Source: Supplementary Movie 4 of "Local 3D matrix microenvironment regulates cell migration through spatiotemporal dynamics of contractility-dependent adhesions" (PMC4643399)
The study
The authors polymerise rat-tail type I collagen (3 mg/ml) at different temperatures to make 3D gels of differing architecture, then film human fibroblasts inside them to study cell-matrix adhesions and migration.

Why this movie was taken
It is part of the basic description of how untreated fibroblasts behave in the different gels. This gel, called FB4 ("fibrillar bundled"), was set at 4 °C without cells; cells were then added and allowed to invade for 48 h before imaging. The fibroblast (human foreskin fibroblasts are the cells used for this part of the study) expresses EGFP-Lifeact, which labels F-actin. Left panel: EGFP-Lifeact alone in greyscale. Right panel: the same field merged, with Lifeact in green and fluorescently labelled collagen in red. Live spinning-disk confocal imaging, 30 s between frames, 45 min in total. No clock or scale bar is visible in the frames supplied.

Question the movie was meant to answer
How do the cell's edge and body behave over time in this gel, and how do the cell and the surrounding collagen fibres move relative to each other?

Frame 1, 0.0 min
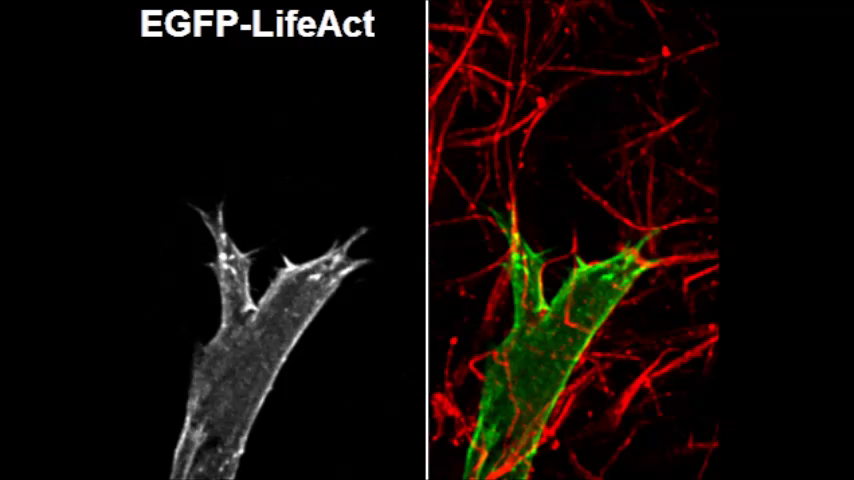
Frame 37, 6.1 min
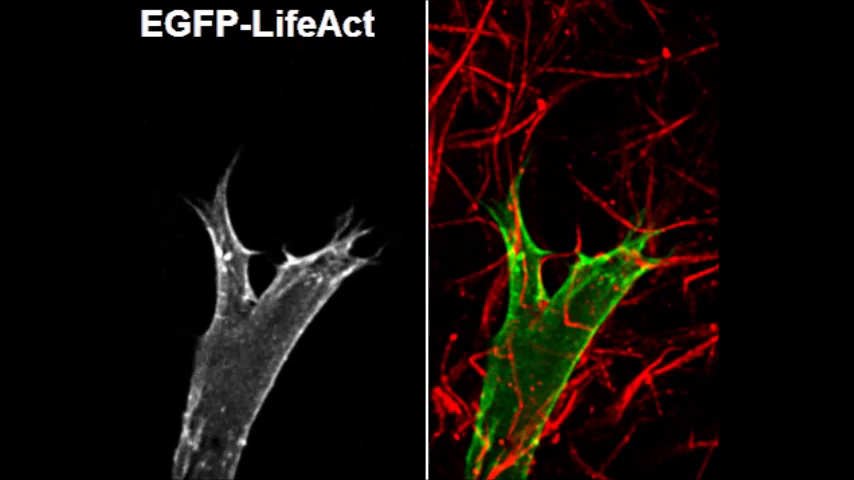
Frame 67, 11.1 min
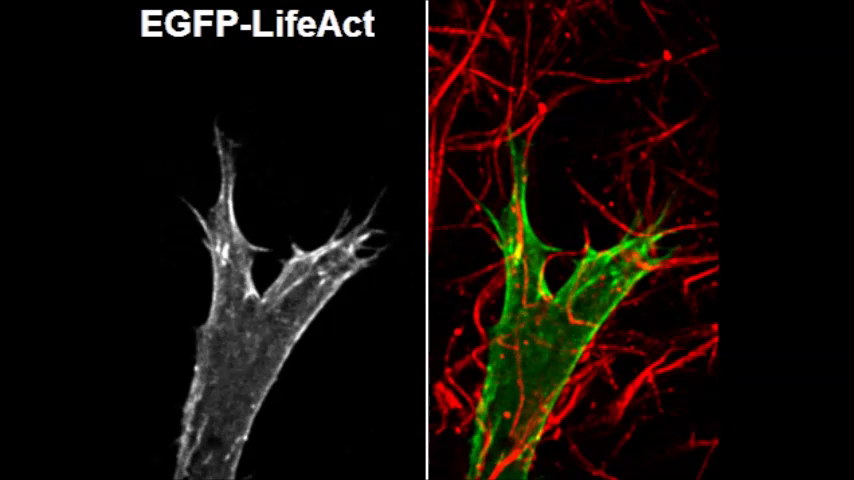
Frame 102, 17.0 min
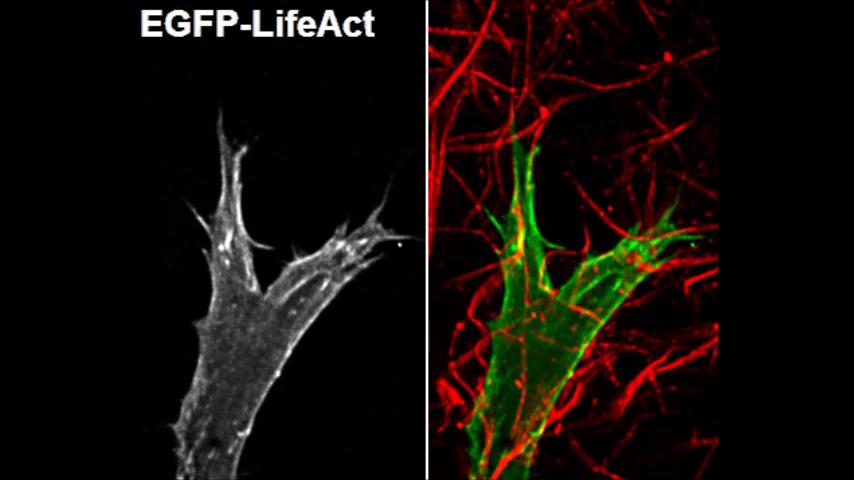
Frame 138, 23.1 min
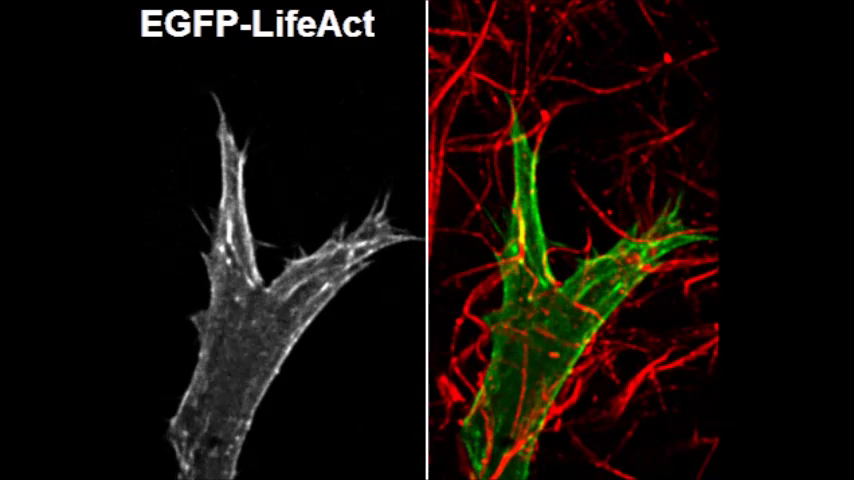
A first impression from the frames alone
A persistent F-actin spot sits where slack, kinked collagen meets a straightened fibre. Seen: the longitudinal fibre under the body starts with an angular bend and becomes nearly straight by about 16-24 min. The segment ahead of it, in the arm base, buckles at about 18-20 min and sharpens toward a Z shape that lasts to 45 min. A compact Lifeact spot appears at the lower end of the kink by about 19 min and stays there for the rest of the movie. In later frames that end looks continuous with the long body fibre. Inference: the cell may grip collagen at this point and carry it forward, compressing the part ahead and tensing the part behind. That would be a point-like clamp behind the leading tip moving collagen forward, whereas the fibres ahead of the tip are drawn back. The continuity of the two fibres is judged from a projection and is uncertain.

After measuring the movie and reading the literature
Actin spot marks a collagen junction dragged forward
In one crawling skin fibroblast, a bright actin spot appears at a junction of collagen fibres just as that junction starts to move forward and the fibre ahead folds, but all eight other collagen features checked under the body also moved forward with no spot, so the spot is probably an ordinary long-lived grip and not the motor.

What could not be tested comes first. There is no adhesion marker, depth, myosin block or cutting for this cell, and this is one spot in one movie. The three other movies opened carry paxillin, so an actin spot cannot be sought in them.

The spot is real. At a junction of thin collagen fibres at the base of the left arm, Lifeact is indistinguishable from body texture until about 13-15 min, then exceeds every body window from 18 min. It is present in 98% of later frames, while 0 of 8 other collagen features under the body carry one. It is neither bleed-through nor drift. The fibre ahead folds at about 18-20 min and stays folded, easing after 40 min. The first reader's claim that the spot stays there to the end needs correcting: it is within 2.4 px of the junction from 21 to 37 min, but the two part to 4.4 px (0.6 um) by 45 min, when the junction slips back.

Does the spot carry the collagen? In favour, the junction is almost still until 15.5 min and then moves at 0.7 px/min, just as the spot appears, while two neighbouring landmarks were slowing. Against, all 8 spot-free features also moved forward, by 7-20 px. Two landmarks had gone 19-24 px in the first 15 min. The body fibre was straight by 15 min, and the fibre ahead had lost 8 of its 22 px before the spot was strong. Spot and junction steps hardly correlate (r 0.15).

The likeliest reading is a long-lived adhesion at a junction that joins collagen already drawn forward by the whole cell. Collagen ahead is drawn back, so the fibre between must slacken. The spot's life and speed resemble the paper's stable adhesions, but its identity is inferred. A tow through the branch to the fork is possible, though the fork shows no clear speed change when the junction starts.

The paper already reports collagen drawn backward ahead of the cell and forward near its body. Fig 2f's montage does not cover the junction, and Supplementary Fig 3e shows fixed FB4 cells without collagen. The nearest other paper opened maps such motion in bladder cancer cells. What is left is a single event: a spot at one junction, the fold ahead of it, and the later parting. Z-stacks, paxillin with Lifeact, and separate cuts of the spot, body fibre and branch would decide it.

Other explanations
1. Point clamp: the spot itself drives the junction (first reader). For: start times coincide, in 1 of 1 event. Against: 8 of 8 spot-free features also moved forward; straightening and part of the shortening came first; late separation; step correlation 0.15. About 20%.

2. Towed by a third fibre joining the junction to the actin-rich fork. For: the branch is visible; the fork moves 24 px against 14 px in 18-40 min; fork-junction distance grows from 21 to 31 px. Against: motion lies 32 degrees from the branch but 14 from the body fibre; the fork shows no clear speed change at 15 min (fitted break anywhere from 4 to 31.5 min), so it does not explain the junction's start. About 15%.

3. Chance overlap in projection, or an endocytic or other actin punctum. For: no depth data; poor step correlation; the spot is 3-4 px off at the start and 4.4 px off at the end. Against: within 2.4 px over 21-37 min while both move. About 5%.

4. Bleed-through, drift or repeated frames: excluded.

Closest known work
Nearest opened: PMC4643399 (source). Same cell and the same two-way collagen motion, plus stable fibre-coupled adhesions elsewhere. Left as new: one interior actin spot at a fibre junction, its timing with that junction's start and the fold, and the later parting.

PMC9098560 (opened, passages): bladder cancer cells, live actin and 3D fibre displacement; opposite fibre motion at front and rear, displacements toward the nucleus, actin-rich regions compared with displacement. It maps fields in other cells, not one junction.

PMC11244807 and PMC12973349 (not opened, abstract start only): collagen networks buckle or soften under compression.

Recalled work on anterior prestrain, hand-over-hand collagen pulling and clathrin lattices gripping fibres was searched for and not retrieved, so it is untested and novelty is not claimed against it.

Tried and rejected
Bleed-through, drift and repeated frames: rejected. Body-fibre traces at 1-8 and 14 min took wrong paths; discarded. Projected contour length as strain: it shrinks, so tilt in depth or poor tracing is likely; not used. Backward spot tracking before about 15 min locks on other puncta. Spot-junction step correlation 0.15, against 0.45-0.76 with other collagen: counts against tight coupling. The 'low body' track before about 21 min followed a moving red blob and is dropped. The 'band mid' track has matches down to 0.75 and is less certain. A crossing of fibres in projection is not a fixed material point, so landmark motions are approximate.

